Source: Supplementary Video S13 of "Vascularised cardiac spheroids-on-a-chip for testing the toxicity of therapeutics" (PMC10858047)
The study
The authors make spheroids from human iPSC-derived cardiomyocytes mixed with human cardiac endothelial cells and cardiac fibroblasts (4:2:1, about 3800 cells each). They embed them in fibrin gel in a microfluidic chip together with human umbilical vein endothelial cells (HUVECs), which are meant to form a vessel network, and use the chip to test drugs for effects on the heart tissue.

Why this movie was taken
It belongs to the drug test. After 10 days in the chip, 10 µM vandetanib, a tyrosine kinase inhibitor, in medium with 0.1% DMSO was injected into the side medium channels. This clip was taken 3 min after injection; companion clips were taken before and 120 min after. It is a single bright-field view with a 10x objective and no fluorescent marker. The methods state recording at 60 frames per second; the playback speed of this file is not confirmed. There is no printed clock or scale bar.

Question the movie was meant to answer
Does the spheroid contract during the clip and, if so, how often, how regularly and which parts move?

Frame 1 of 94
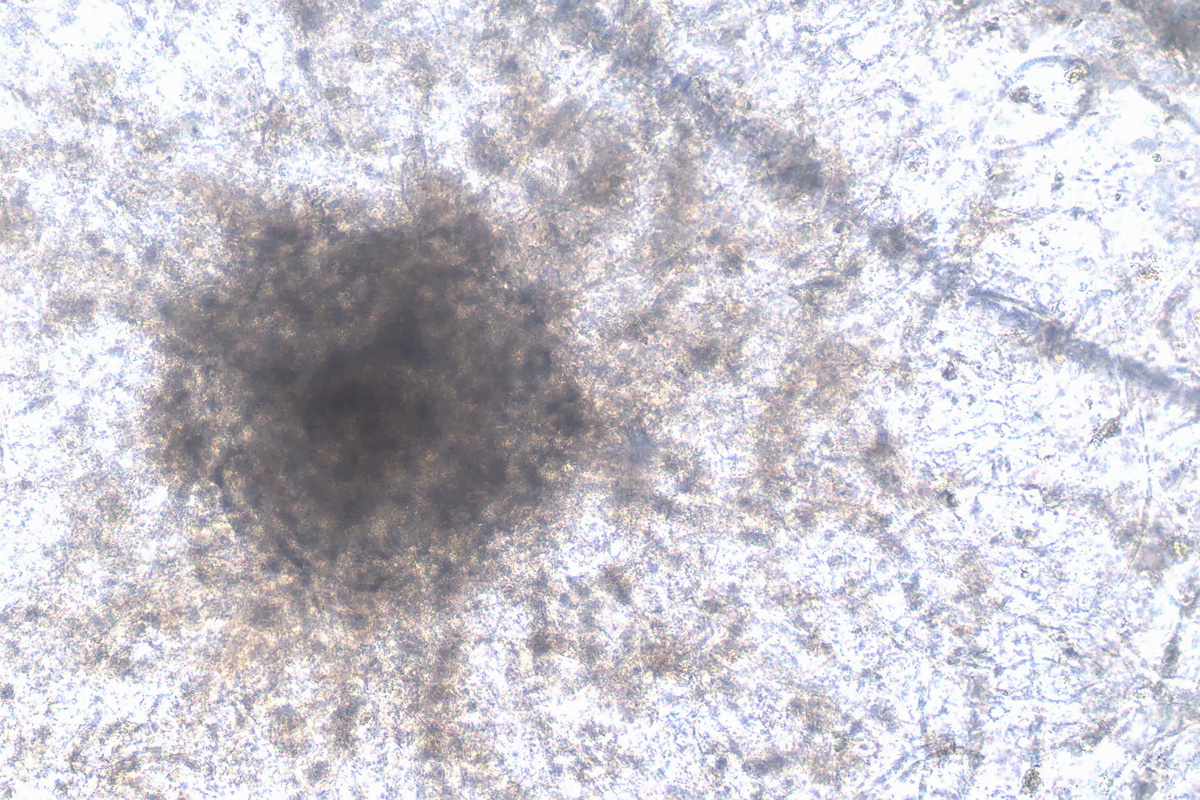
This cardiac spheroid is a small piece of engineered heart tissue, built from iPSC-derived cardiomyocytes, cardiac endothelial cells and fibroblasts and held in fibrin alongside HUVECs. Its thick, packed centre blocks most of the transmitted light, while the margin is thinner and ragged and grades into scattered cells and matrix, suggesting that after ten days cells have spread into or joined with the gel. The long blurred strand beside the spheroid is probably not an endothelial cord: in the pre-drug clip of the same tissue it lies elsewhere relative to a thin curved tube farther out, so it is more likely a fibre or mark outside the tissue layer. That curved tube, edged by paired walls in the sharper pre-drug clip, is the better vessel candidate, though no marker confirms it.

In such tissue, cardiomyocytes typically fire spontaneously; gap junctions pass the action potential between cells, calcium enters and triggers further release from the sarcoplasmic reticulum, and the sarcomeres shorten. Fibroblasts and matrix transmit that pull, so a beat should appear as brief inward motion followed by recoil.

Vandetanib inhibits VEGFR2, EGFR and RET, and is known from other work to block hERG potassium current, delaying repolarisation (PMC5891061). Three minutes allows ion-channel effects if enough drug has diffused in from the side channels, but probably not vessel remodelling. The spheroid is intact here, with no obvious break-up; one frame cannot show whether it is contracted, relaxed or quiescent.

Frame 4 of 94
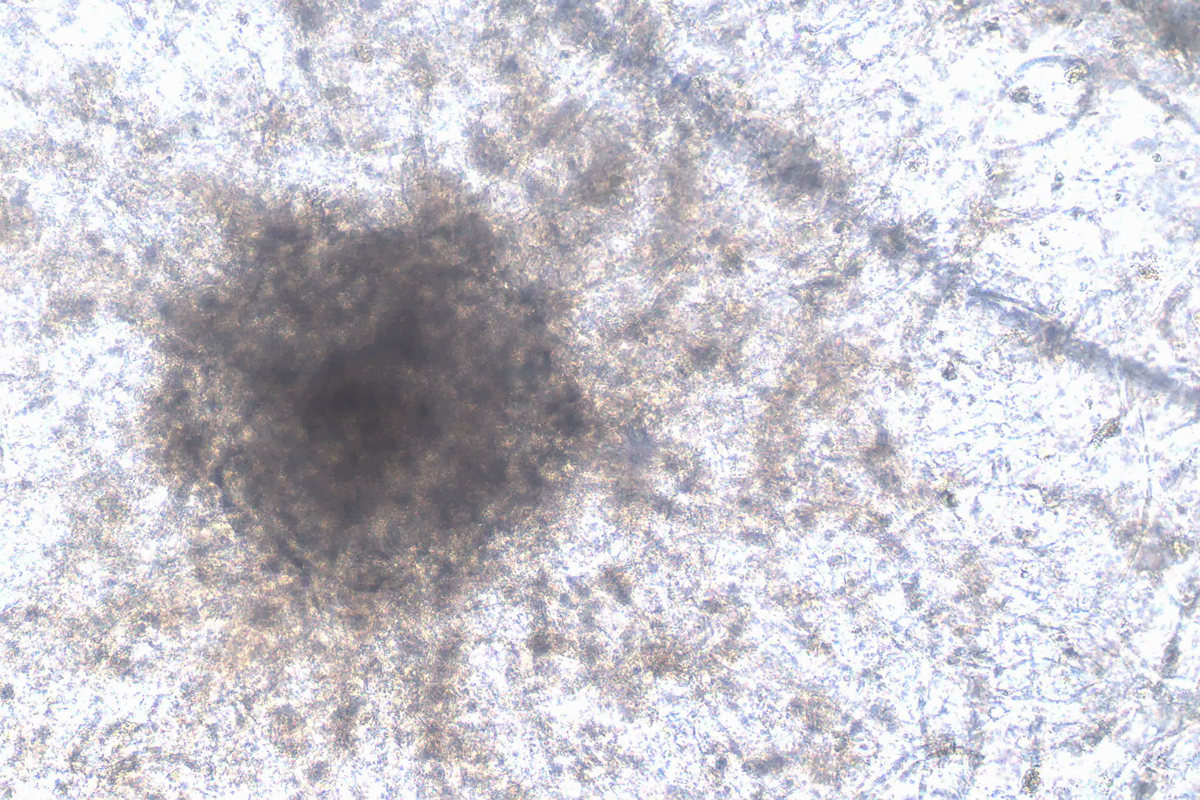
The spheroid shows no resolvable contraction over this interval. Its ragged margin, the dense clumps of cells along its edge and the strand in the neighbouring gel all keep their positions, so the tissue is neither pulling inward nor recoiling by a measurable amount. The only difference is a slight softening of texture in the opaque core, which is more likely video compression than cells shortening, because the surrounding tissue does not move with it.

If the file keeps the recording rate of 60 frames per second, these three frame steps cover only about 50 ms. Cardiac tissue beating spontaneously spends much of each cycle in diastole, with cytosolic calcium low and the sarcomeres relaxed, so this stillness probably fits a pause between beats. A held contraction, motion too small to see at this magnification, or a spheroid that is not beating would look the same, so it is not yet evidence of a vandetanib effect.

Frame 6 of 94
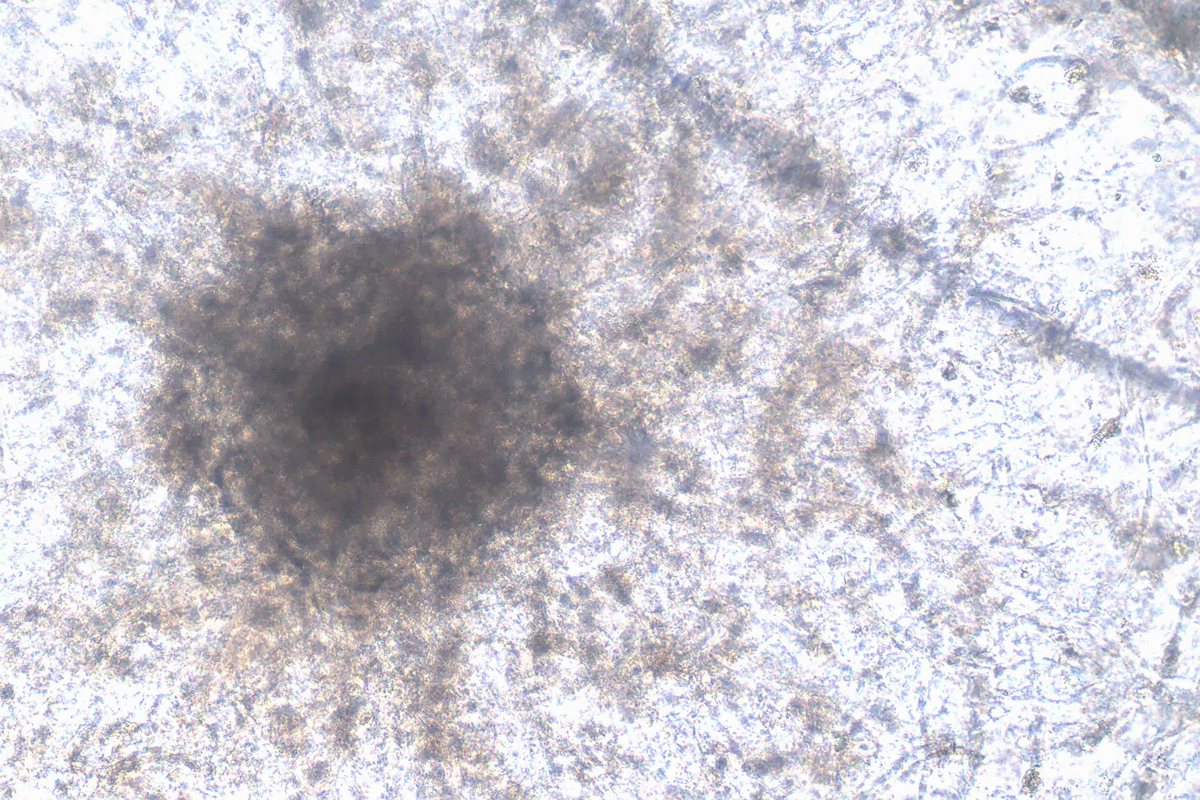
The spheroid is still mechanically quiet: its margin, the cell clumps along its edge and the neighbouring strand all hold their positions, so no group of cardiomyocytes is visibly shortening or relaxing. The faint change in grain within the core has no matching displacement at the edge, so I don't read it as contraction.

At 60 frames per second, the clip so far would span only about 80 ms. In other iPSC-cardiomyocyte tissues, shortening and relaxation together usually take several hundred milliseconds, so a strong beat in mid-course should already have shifted the margin. That makes diastole or quiescence somewhat more likely, although a brief plateau at peak contraction or very weak shortening remains possible. The stillness is too short to give a rate or to suggest that vandetanib has slowed or stopped beating.

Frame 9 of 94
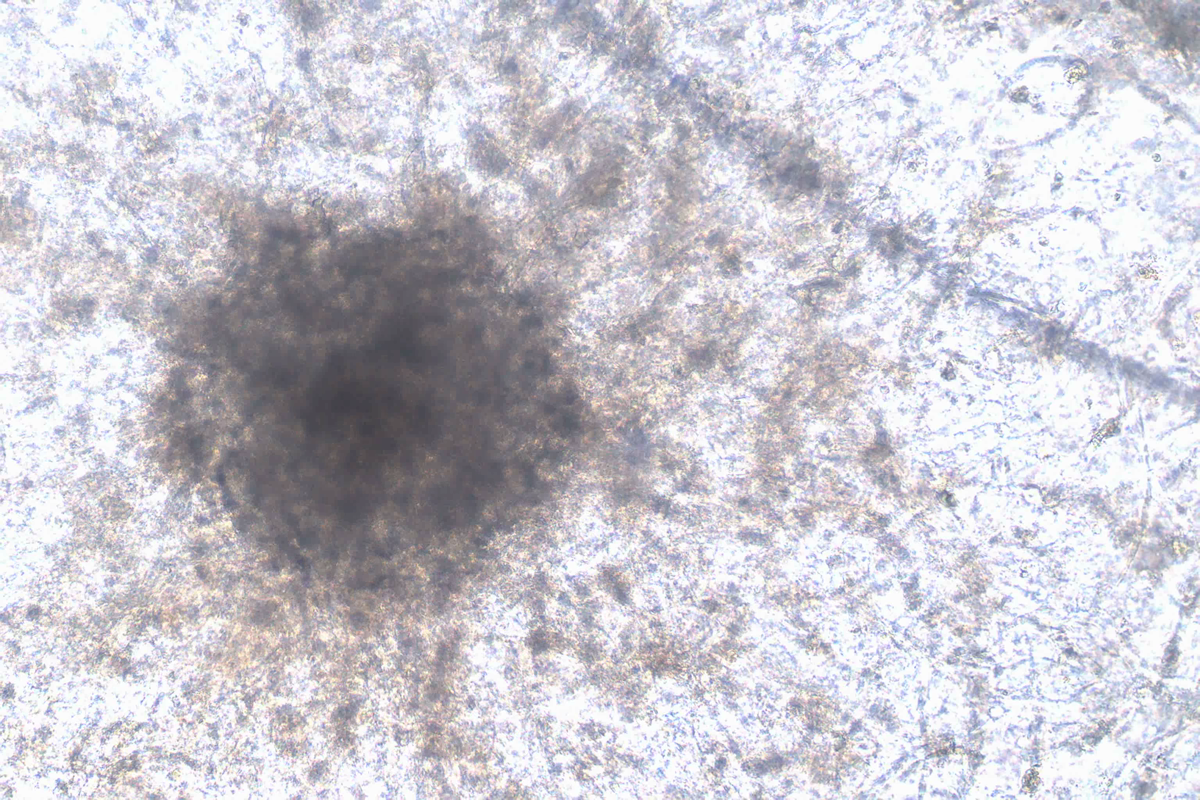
The spheroid contracts: between frames 7 and 9 its cardiomyocytes shorten together and pull the margin and the surrounding gel inward from all sides. The tissue is at rest through frame 7, barely strained at frame 8 and at its most contracted at frame 9, so the softening of the core's mottling accompanies real shortening. The movement is small, about 1% of the spheroid's radius averaged around the rim, which is why the outline looks almost unchanged. The flank facing the strand pulls in most, nearly 2%, and the upper edge only about half a percent.

Gel more than a full radius beyond the margin still moves inward by over half as much as the rim, so the contractile cells are mechanically joined to the fibrin, probably through fibroblasts and the matrix they have attached to. The near-simultaneous pull fits a propagated action potential and calcium-triggered shortening in coupled cells, although neither voltage nor calcium is reported here. The tissue can therefore still excite and generate force 3 min after vandetanib; one upstroke says nothing about rate or repolarisation.

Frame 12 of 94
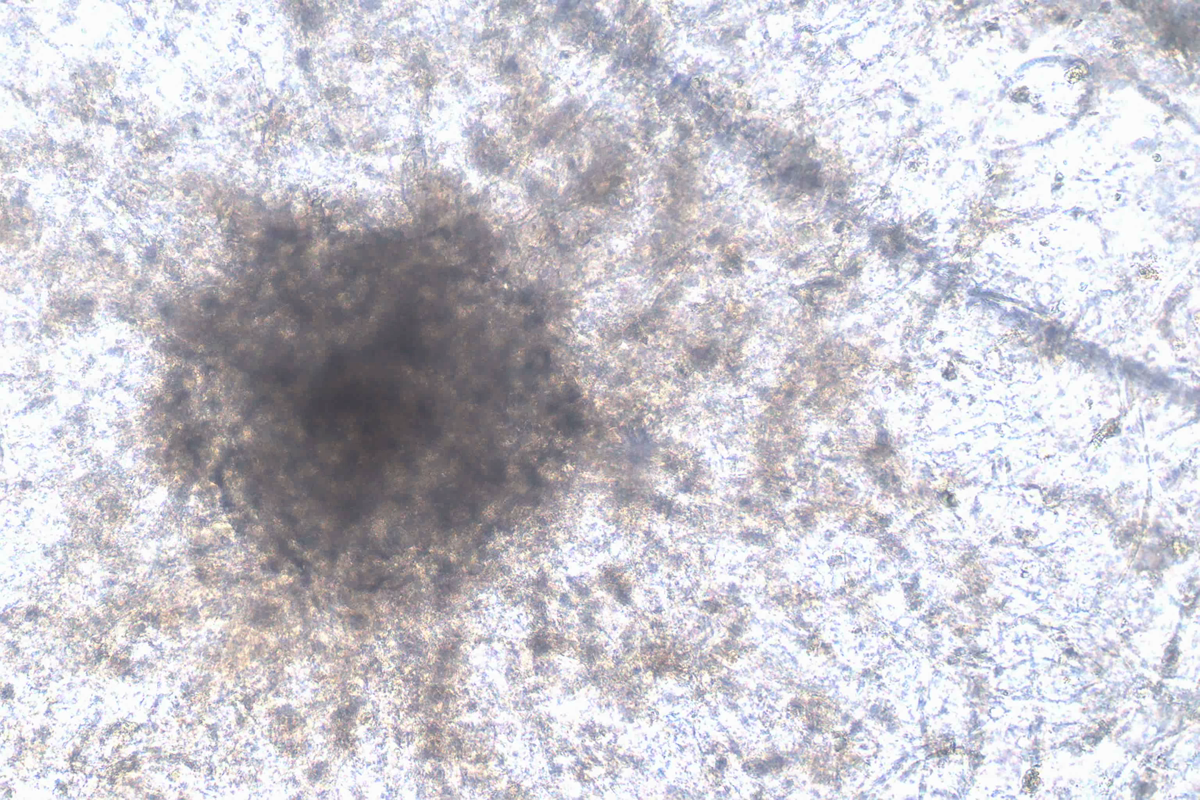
The spheroid relaxes and completes a beat: the margin and the surrounding gel spring back outward after the contraction at frame 9. The strain has fallen to a little under half by frames 10-11 and to less than a tenth of its peak by frame 12, when the curved cell border, the rim clumps and the gel have almost returned to where they rested before. The sharper rim detail at frame 12 therefore marks the return to diastole, with cells coming back to their resting positions.

Relaxation takes roughly three frames, longer than the one to two frames of shortening. In cardiomyocytes this phase follows repolarisation, as SERCA and the sodium-calcium exchanger clear cytosolic calcium and the crossbridges detach; the stretched matrix and fibroblasts probably add elastic recoil. hERG block would be expected to delay this step, and in other iPSC-cardiomyocyte cultures a selective hERG blocker lengthened relaxation by about 20% (PMC7582727). Relaxation here is essentially complete and has no visible secondary twitch, but its normal duration is not known from this beat, so no vandetanib effect follows yet.

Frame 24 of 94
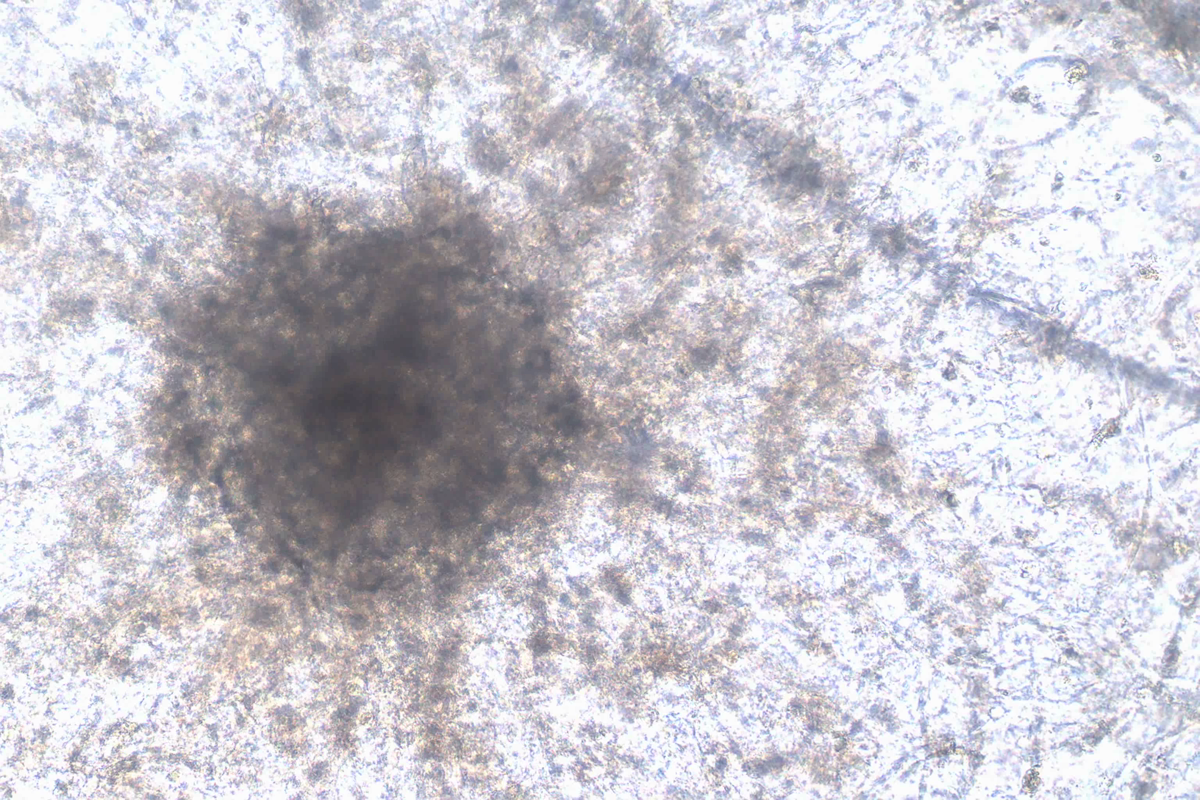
The spheroid beats a second time and is back in diastole by frame 24. The cardiomyocytes rest from about frame 13 to 18, then the rim and neighbouring gel draw inward to a peak at frame 20, remain about two-thirds contracted through frames 21-22 and recoil over frames 23-24. The pull is almost as large as the first and has the same layout, strongest on the flank facing the strand, so the same mass of coupled cells is probably being activated each time.

The two contractions are about 11 frames apart, with most of that cycle spent relaxed. Taking the file at 60 frames per second would give over 300 beats per minute and a whole contraction and relaxation in less than 0.1 s. In other iPSC-cardiomyocyte cultures the rise alone takes about 0.2 s (PMC7582727), and day-10 cardiac spheroids beat near 2 per second (PMC7033479). The frames are therefore probably spaced more widely than that, and a rate in beats per minute cannot be given. A return of the same contraction after a quiet diastole fits spontaneous pacemaking that continues despite vandetanib.

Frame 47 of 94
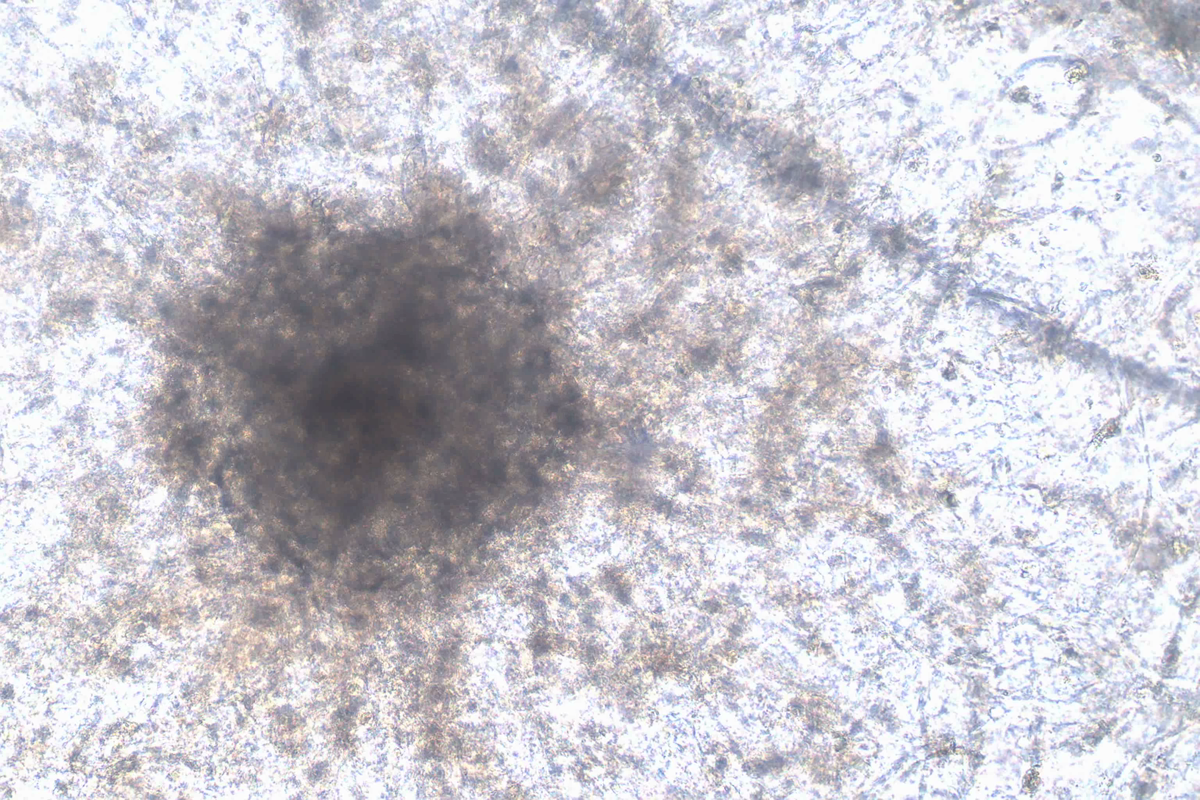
The spheroid contracts twice more in this interval, with inward pulls at frames 31-33 and 42-45, and is relaxed again by frame 47. The recurring loss of grain in the core coincides with these contractions. The third beat stays strained for three sampled frames and the fourth peaks sharply at frame 43; since their onsets are about 11 frames apart like the earlier ones, the difference in shape is probably where the sparse frames fall within each beat.

Early in each contraction the lower rim, which bears the curved border, leads the upper edge: at frame 42 it has covered over half of its travel while the upper part has hardly moved. That could be an excitation wave starting in the lower tissue and spreading through gap junctions, but a camera that reads its rows in sequence would produce the same gradient, so I do not assign a pacemaker site.

The steady spacing suggests one dominant spontaneous pacemaker. Each beat ends in full relaxation before the next begins, so there is no sign so far of the extra, early contractions that excessive hERG block can trigger.

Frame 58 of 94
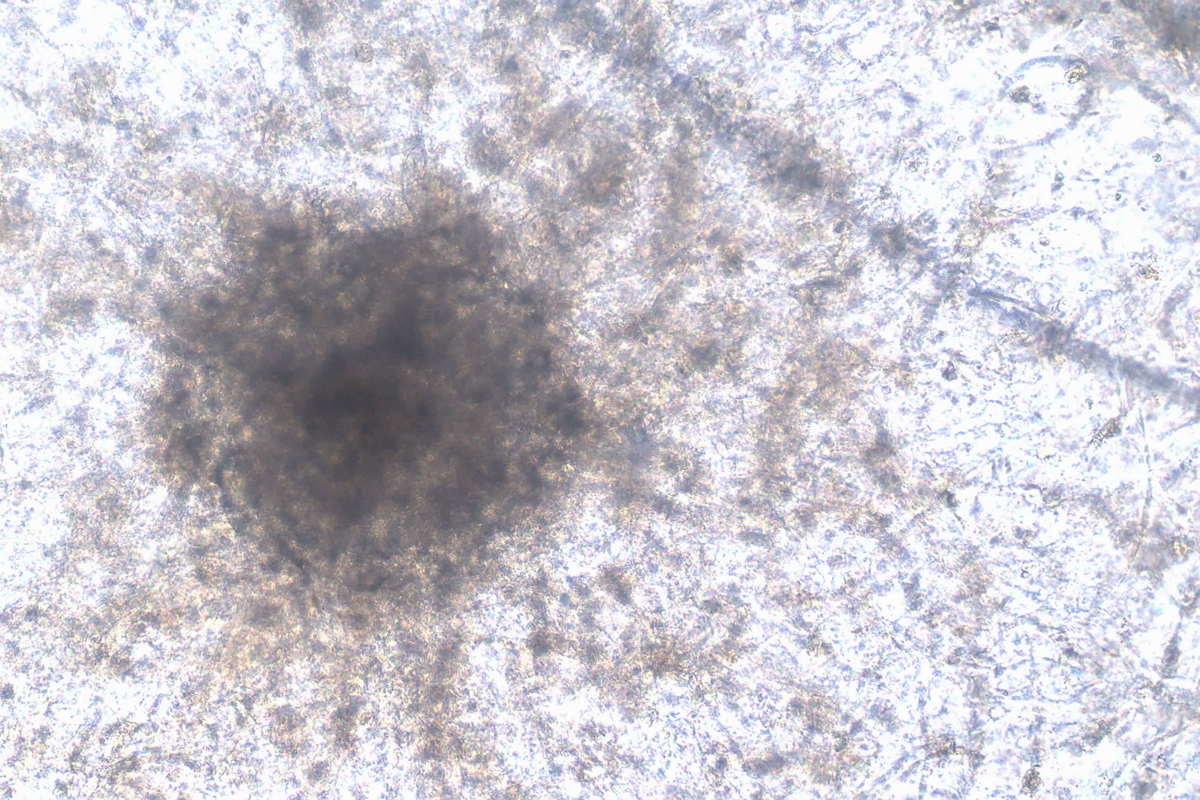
The spheroid completes a fifth beat: its rim and the nearby gel are at rest until about frame 52, pull inward to a peak at frame 54, hold a little over half of that strain through frames 55-56 and are back in place by frame 58. The excursion is as large as in the first beat, so the cardiomyocytes show no loss of force over this stretch. The core loses its fine grain only while the tissue is strained, as expected if the cells are moving.

The beat again comes about 11 frames after the previous one, and the relaxed phase remains clearly longer than the contracted phase. In other work 3 µM vandetanib produced early afterdepolarisations in all isolated iPSC-cardiomyocytes tested (PMC5891061), which in a tissue might appear as a secondary twitch or an incomplete relaxation. I see neither here. The coupled cells may be suppressing such events, or the drug may not yet have reached them at that concentration; mechanical motion alone cannot tell which. The outline stays intact, with no sign of acute structural damage.

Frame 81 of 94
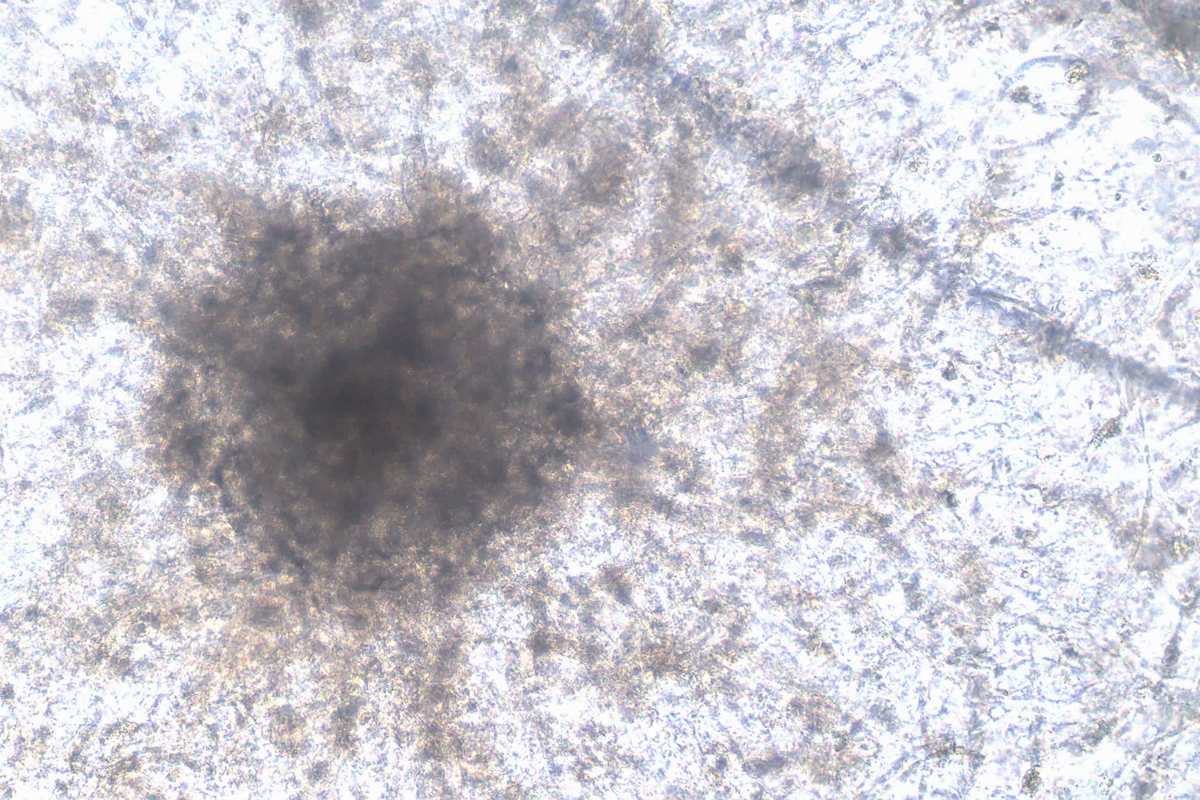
The spheroid beats a sixth and a seventh time, and rests in diastole at frame 81. The rim and gel pull inward at frames 65-67 and again at frames 76-79, so the brief change in core and rim detail around frames 77-78 belongs to a contraction and its recoil. Both pulls reach more than four-fifths of the strongest excursion so far; with only one or two frames per upstroke, a slightly lower value probably means the true peak fell between frames, and I would not read it as weakening or alternans.

The onsets remain 11-12 frames apart, and every beat is followed by a full relaxation. The cardiomyocytes thus keep a regular one-contraction-per-cycle rhythm with no skipped, paired or premature beat, which argues against an overt arrhythmia at this moment. Vandetanib can still be acting: hERG and sodium-current block could lengthen the action potential or slow its upstroke without breaking the rhythm, and motion sampled this coarsely would not resolve such changes.

